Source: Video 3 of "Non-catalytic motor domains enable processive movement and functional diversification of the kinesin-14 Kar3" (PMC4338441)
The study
The authors purify full-length Kar3 paired with its non-motor partner Cik1 or Vik1 from Saccharomyces cerevisiae, and watch fluorescently labelled motors on microtubules in vitro to learn how they behave and what the partner contributes.

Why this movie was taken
It is a mixing experiment. Two batches of wild-type Cik1–Kar3, labelled through a HaloTag on Kar3, were mixed before imaging: one with TMR (red), one with Alexa488 (green). Each coloured spot reports labelled motor; a spot containing both labels would show both colours. There are no cells. The motors are on taxol-stabilized pig-brain microtubules fixed to a coverslip; the caption names no microtubule colour, so these may not be visible. ATP is not stated for this clip but is presumably present. Single panel, multi-colour TIRF microscopy, one frame every 3 s, 100 frames, printed clock 0 to 297 s. Scale bar 5 µm.

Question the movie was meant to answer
How do the red and green signals relate to each other in space, and what, if anything, do the spots do over time?

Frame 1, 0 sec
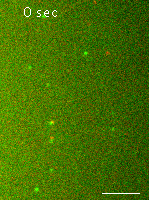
Cik1–Kar3 is a heterodimer in which Kar3 supplies the only ATP-hydrolysing motor head. Its partner Cik1 lacks a catalytic motor domain and helps Kar3 bind and use microtubules. Kinesin-14s move toward the minus end, and in yeast this complex works on spindle microtubules and in nuclear fusion during mating. A lone head should let go of its track easily, so sustained travel would need either help from Cik1 or several motors working as a team. The mixing experiment separates these possibilities: each heterodimer carries one HaloTag on its single Kar3, so a particle that truly holds both TMR and Alexa488 must contain at least two Kar3 molecules.

At the start, labelled motor is sparse on the surface. Most spots carry Alexa488 alone and a few carry TMR alone, as expected if most particles came from one batch. In one particle the two labels overlap with a slight offset, and just below it a TMR spot sits against an Alexa488 spot, a few tenths of a micrometre apart. These could be joined motors, neighbours on one microtubule, or imperfect channel alignment. The microtubules are not visible, so which spots share a track is unknown, and a single frame cannot show movement. Shared travel would be the stronger evidence for association.

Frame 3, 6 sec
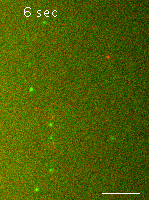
Single-label Cik1–Kar3 particles are moving along tracks, and the two closely paired sets do not behave as joined motors. In the overlapping particle, the TMR signal pulls away from the Alexa488 signal and ends about 1 µm from it, while the Alexa488 spot shifts only slightly the other way. In the pair below, the labels overlap at 3 s, then the Alexa488 spot lies on the other side of a now fainter TMR signal, so they have passed each other. The overlap at 0 s was therefore probably chance proximity, not a stable complex. The two TMR particles also head in opposite directions along the same line. For a minus-end motor, that suggests two microtubules of opposite polarity lying together there, although the tracks are unseen.

Elsewhere, a TMR spot and two Alexa488 spots each shift steadily the same way, about 0.1–0.2 µm/s, and another Alexa488 spot drifts the opposite way. Two Alexa488 spots hold still, so stage drift is not the cause. Diffusion cannot be excluded over two intervals. Other Alexa488 spots vanish or appear, probably by unbinding and binding; bleaching could also explain losses.

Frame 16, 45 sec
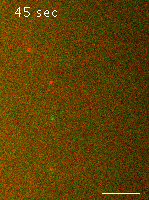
Cik1–Kar3 is now clearly travelling processively, and motors use one line in both directions. The TMR particle that separated from its Alexa488 neighbour advances steadily for about 4.6 µm over 39 s, roughly 0.12 µm/s, which makes diffusion an unlikely explanation. An Alexa488 particle near the top runs the opposite way at a similar speed and is still going, dimmer, at 45 s. On the left, Alexa488 and later TMR particles move the same way along one line, so both batches behave alike.

The former Alexa488 neighbour creeps away at about 0.06 µm/s until 24 s, turns without a gap and runs back at about 0.1 µm/s. This is most simply one motor reversing, though another Alexa488 motor came close beforehand. A minus-end motor could turn by stepping from one microtubule onto an antiparallel neighbour; in the companion movie with visible tracks, single Cik1–Kar3 motors shuttle like this in microtubule overlaps.

Nearly all travelling particles carry one label, favouring single heterodimers, probably with Cik1 helping hold the track. One bright TMR particle at 12–21 s has a weak Alexa488 signal, too brief to judge. Multimers formed before mixing without exchange remain possible. The fading Alexa488 background suggests bleaching contributes to losses.

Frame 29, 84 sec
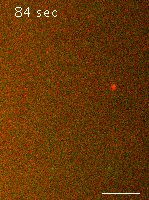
Cik1–Kar3 particles keep binding, travelling and disappearing, and opposing motors share a track line without joining. The upper Alexa488 motor noted earlier keeps going, dimmer, and adds about 3.2 µm by 84 s. A TMR particle on the same line covers about 1.3 µm the opposite way from 66 to 78 s, then is lost. The gap between them shrinks from about 2.5 µm at 72 s to about 1.3 µm at 78 s, so they are approaching head-on, as expected if antiparallel microtubules lie along this line.

The TMR particle at upper left advances about 1.3 µm from 45 to 57 s, roughly 0.11 µm/s, and is gone by 66 s. Right of centre, a faint Alexa488 particle covers about 5 µm at roughly 0.15 µm/s. At right, a bright TMR particle present from 72 s moves the opposite way at about 0.08 µm/s. Its brightness could mean more than one motor, but these frames cannot count dyes. A new Alexa488 spot at lower right stays put from 75 s.

No joined pair appears, but the still-fading Alexa488 background makes the absence of partners weaker evidence than before, because bleached motors would be invisible.

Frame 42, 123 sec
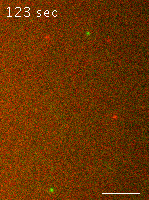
Cik1–Kar3 keeps making long, steady runs, and each moving particle still shows one label. The bright TMR particle at right advances about 3.9 µm in 39 s, roughly 0.10 µm/s, with no visible pause or reversal. Such persistence argues for directed stepping over diffusion and means the motor rarely lets go, probably because Cik1 helps hold the track. Two more TMR particles move the same way, the upper-left one from 102 s at about 0.11 µm/s and the upper-right one from 111 s at about 0.09 µm/s.

The faint Alexa488 motor left of centre is still on the run it began near the top. It has now covered about 11 µm since 6 s at about 0.09 µm/s, the longest run so far.

Two bright Alexa488 spots appear at 123 s, well away from any TMR particle, suggesting fresh binding. They show that newly arrived Alexa488 motors remain detectable, so bleaching weakens the absence of mixed pairs less than I suggested. Same-label multimers remain possible.

The stationary Alexa488 spot at lower right dims by 93 s and brightens again at 108 s without leaving its place, as a bound motor with a fluctuating dye would, although a second motor could have joined it.

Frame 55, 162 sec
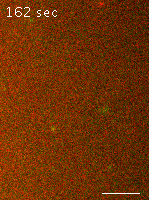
Single-label Cik1–Kar3 particles keep making long one-way runs, and stepping rate depends on where the motor is on its track. The bright TMR particle at right moved at about 0.09 µm/s until 120 s, then at about 0.2 µm/s until 144 s; it slows to about 0.1 µm/s and is gone by 159 s. An Alexa488 motor crossed the same stretch at 0–18 s at about 0.18 µm/s. Two batches going fast in one place point to the track, perhaps a second microtubule or a different lattice, more than to a chance change in one motor. The run ends roughly 1 µm short of a stationary Alexa488 spot, so the two do not visibly join.

The upper-left TMR particle covers about 3.6 µm in 27 s, while the upper Alexa488 motor travels a similar distance the opposite way, so both batches remain processive. The bright lower Alexa488 spot is gone by 126 s, consistent with brief binding or bleaching.

The long-running Alexa488 particle left of centre brightens abruptly at 147 s, so a second Alexa488 motor may have landed on or beside it, and then moves at only about 0.07 µm/s. It looks slightly mixed at 162 s, but shows no sustained TMR signal, so noise is the likelier reading.

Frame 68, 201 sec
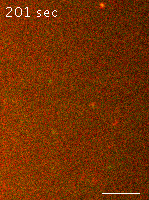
Cik1–Kar3 still binds and travels, and this interval shows two labels moving together. A bright particle entering near the top carries strong TMR and strong Alexa488 signal in every frame from 189 to 201 s, with no measurable offset, while advancing slowly. An even brighter TMR particle seen earlier at right had no Alexa488 signal, so channel spillover is unlikely. The particle probably contains at least two Kar3 molecules, unless two motors happen to travel side by side.

At right, an Alexa488 particle covers about 2.3 µm in 15 s (about 0.15 µm/s). At 195 s TMR appears on it, and both labels advance together to 201 s within about 0.3 µm, more slowly at about 0.1 µm/s. A second motor may have landed on or beside the first.

Left of centre, the Alexa488 particle shows no clear TMR at 168 s and then stops, within about 0.2 µm of where another Alexa488 motor turned round at 24 s. A TMR particle runs up to it by 192–195 s and dims almost to background by 201 s, while Alexa488 remains. Stopping and turning at one place suggests a microtubule end, where minus-end motors run out of track.

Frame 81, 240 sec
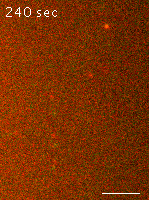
Cik1–Kar3 keeps stepping processively, and the mixed particle stays together on its track. The bright particle near the top covers about 2.8 µm in 39 s with TMR and Alexa488 superimposed throughout, which argues for at least two Kar3 molecules in it. It barely advances until 207–213 s, then runs at about 0.09 µm/s. Near the middle, the second two-label particle keeps both labels until 204 s, then loses Alexa488, by bleaching or separation. Its TMR signal runs on for about 3.8 µm at 0.10 µm/s, so the mixed particle is not faster. On the fast stretch at right, another TMR motor moves at about 0.18 µm/s, as motors did there before.

Left of centre, Alexa488 and a fluctuating TMR signal sit together at the stopping site until 228 s. By 234 s they are about 1 µm apart: the Alexa488 signal moves off back the way it came, while TMR creeps about 0.5 µm further to 237 s and has begun returning by 240 s. Motors therefore meet here by halting at the same place, not as a stable complex. Leaving in the opposite direction fits a switch at a track end onto an antiparallel microtubule. A large two-label flash at 237 s lasts one frame and is probably passing aggregate.

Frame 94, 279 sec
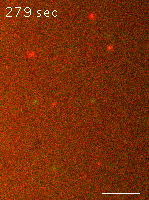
Cik1–Kar3 motors leave the stopping site left of centre in reverse and travel independently. The TMR particle that had crept into that site runs back about 4.2 µm in 39 s (0.11 µm/s). Faint Alexa488 signals ahead move the same way but stay separated. Another Alexa488 particle, starting about 1 µm behind, goes the opposite way at about 0.15 µm/s and reaches the stationary Alexa488 spot below by about 270 s. Both directions along this line again fit antiparallel microtubules lying together, and the arrival suggests that spot also marks a microtubule end.

The mixed particle advances about 2.8 µm at 0.07 µm/s without a long pause. A faint Alexa488 motor behind it on the same line moves at about 0.10 µm/s, closing from about 2.5 to 1.6 µm, so the mixed particle is slower than a single-label motor on its own track. A new TMR spot of similar brightness, present from 267 s, shows little Alexa488, so spillover cannot explain the mixed signal. Its Alexa488 contribution looks weaker by 279 s, perhaps from bleaching.

The upper TMR arrival holds still, as does an Alexa488 spot at left from 246 s, so some bound motors do not step. Another Alexa488 spot is clear at 273 s but gone by 276 s, suggesting brief binding.

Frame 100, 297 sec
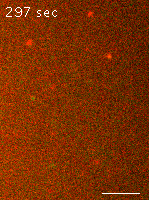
Cik1–Kar3 motors from both batches are still stepping at the end of the clip. Between 288 and 294 s even the stalled spots shift together by about 0.4 µm, so that displacement is stage movement. After allowing for it, the TMR particle left of centre extends its return run by about 1.8 µm (0.10 µm/s). A faint Alexa488 particle near the middle goes the same way at about 0.12 µm/s. The upper-left TMR particle averages about 0.07 µm/s, while the two other TMR spots and the left Alexa488 spot stay bound without stepping.

The mixed particle continues the opposite way at about 0.08 µm/s and still carries Alexa488 signal, weaker than before, in most frames. Having kept both labels for about 7.5 µm since 189 s, it is best read as two or more Kar3 molecules moving as one, by association or aggregation. A streak of TMR lasting one frame is probably unbound or aggregated material sweeping past.

Over the clip, mostly single-label runs favour one Cik1–Kar3 heterodimer being enough for processive travel, although same-label multimers and bleached or unlabelled partners cannot be excluded. The mixed particle shows that multi-motor particles also exist, and its low speed gives no sign that teamwork quickens stepping.

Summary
Cik1–Kar3 pairs one ATP-hydrolysing Kar3 head with Cik1, which has no catalytic motor domain. Here motors from both batches bind sparse, unseen tracks, travel steadily and disappear. At 0 s most particles carry one label, and the two closest TMR–Alexa488 pairs separate or pass each other by 6 s. One of those TMR particles then covers about 4.6 µm by 45 s, and an Alexa488 motor runs about 12 µm by 144 s. Typical speed is 0.07–0.12 µm/s, near 0.2 µm/s on one stretch at right. Left of centre, motors of both batches move in both directions along one line. An Alexa488 motor turns at 24 s; later an Alexa488 and a TMR motor stop at nearly the same place (168–237 s) and signals of both labels leave in reverse. This fits minus-end motors reaching a track end and switching to an antiparallel neighbour, although polarity is not marked. One particle near the top keeps both labels together from 189 to 297 s over about 7.5 µm, and a second shows both at 195–204 s. Kinesin-14s are typically non-processive (PMC10281266); the long single-label runs suggest that one heterodimer can stay on its track, probably with Cik1's help. Fading Alexa488 background shows that bleaching contributes to signal loss.

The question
The two labels are mostly separate in space, and the spots usually bind, travel along a line and vanish; some stay still and some reverse. The movie shows this spatial relation fairly clearly: 0–6 s shows close labels parting, 6–45 s a long TMR-only run, and 192–237 s labels meeting at a stop and then parting. Mixed particles are exceptions: the one at 189–297 s is clear, because a brighter TMR-only particle shows no Alexa488 spillover. The movie answers only partly whether moving motors are single heterodimers. Multimers that formed before mixing and do not exchange would carry one label. Few particles, bleached or unlabelled partners and uncertain labelling efficiency also limit the count of mixed spots.

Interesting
1. Motors stop and turn round left of centre. The two turning sites, at 24 s and 231–237 s, lie within about 0.5 µm of each other. I am confident of the turning place, less so of identity, since several motors crowd it. Switching between antiparallel microtubules is likely, because single Cik1–Kar3 motors shuttle back and forth in visible overlaps in a companion movie. A direct reversal of stepping is an alternative. Polarity-marked, labelled microtubules would decide.

2. Speed depends on place. At right, a TMR motor went from about 0.09 to 0.2 µm/s at about 120 s, and on the same stretch an Alexa488 motor (0–18 s) and another TMR motor (207–219 s) also ran at about 0.18 µm/s. I am fairly sure the track matters, unsure how. Imaging the tracks and comparing single microtubules with bundles at set ATP levels would test this.

3. The mixed particle is slower (about 0.07 µm/s from 240 to 279 s) than a faint Alexa488 motor following on the same line (about 0.10 µm/s). Several motors might hinder one another, or the particle might be a partly inactive aggregate. Confidence is low, as this is one particle. Counting bleaching steps and comparing many particles' speeds on the same tracks would test it.

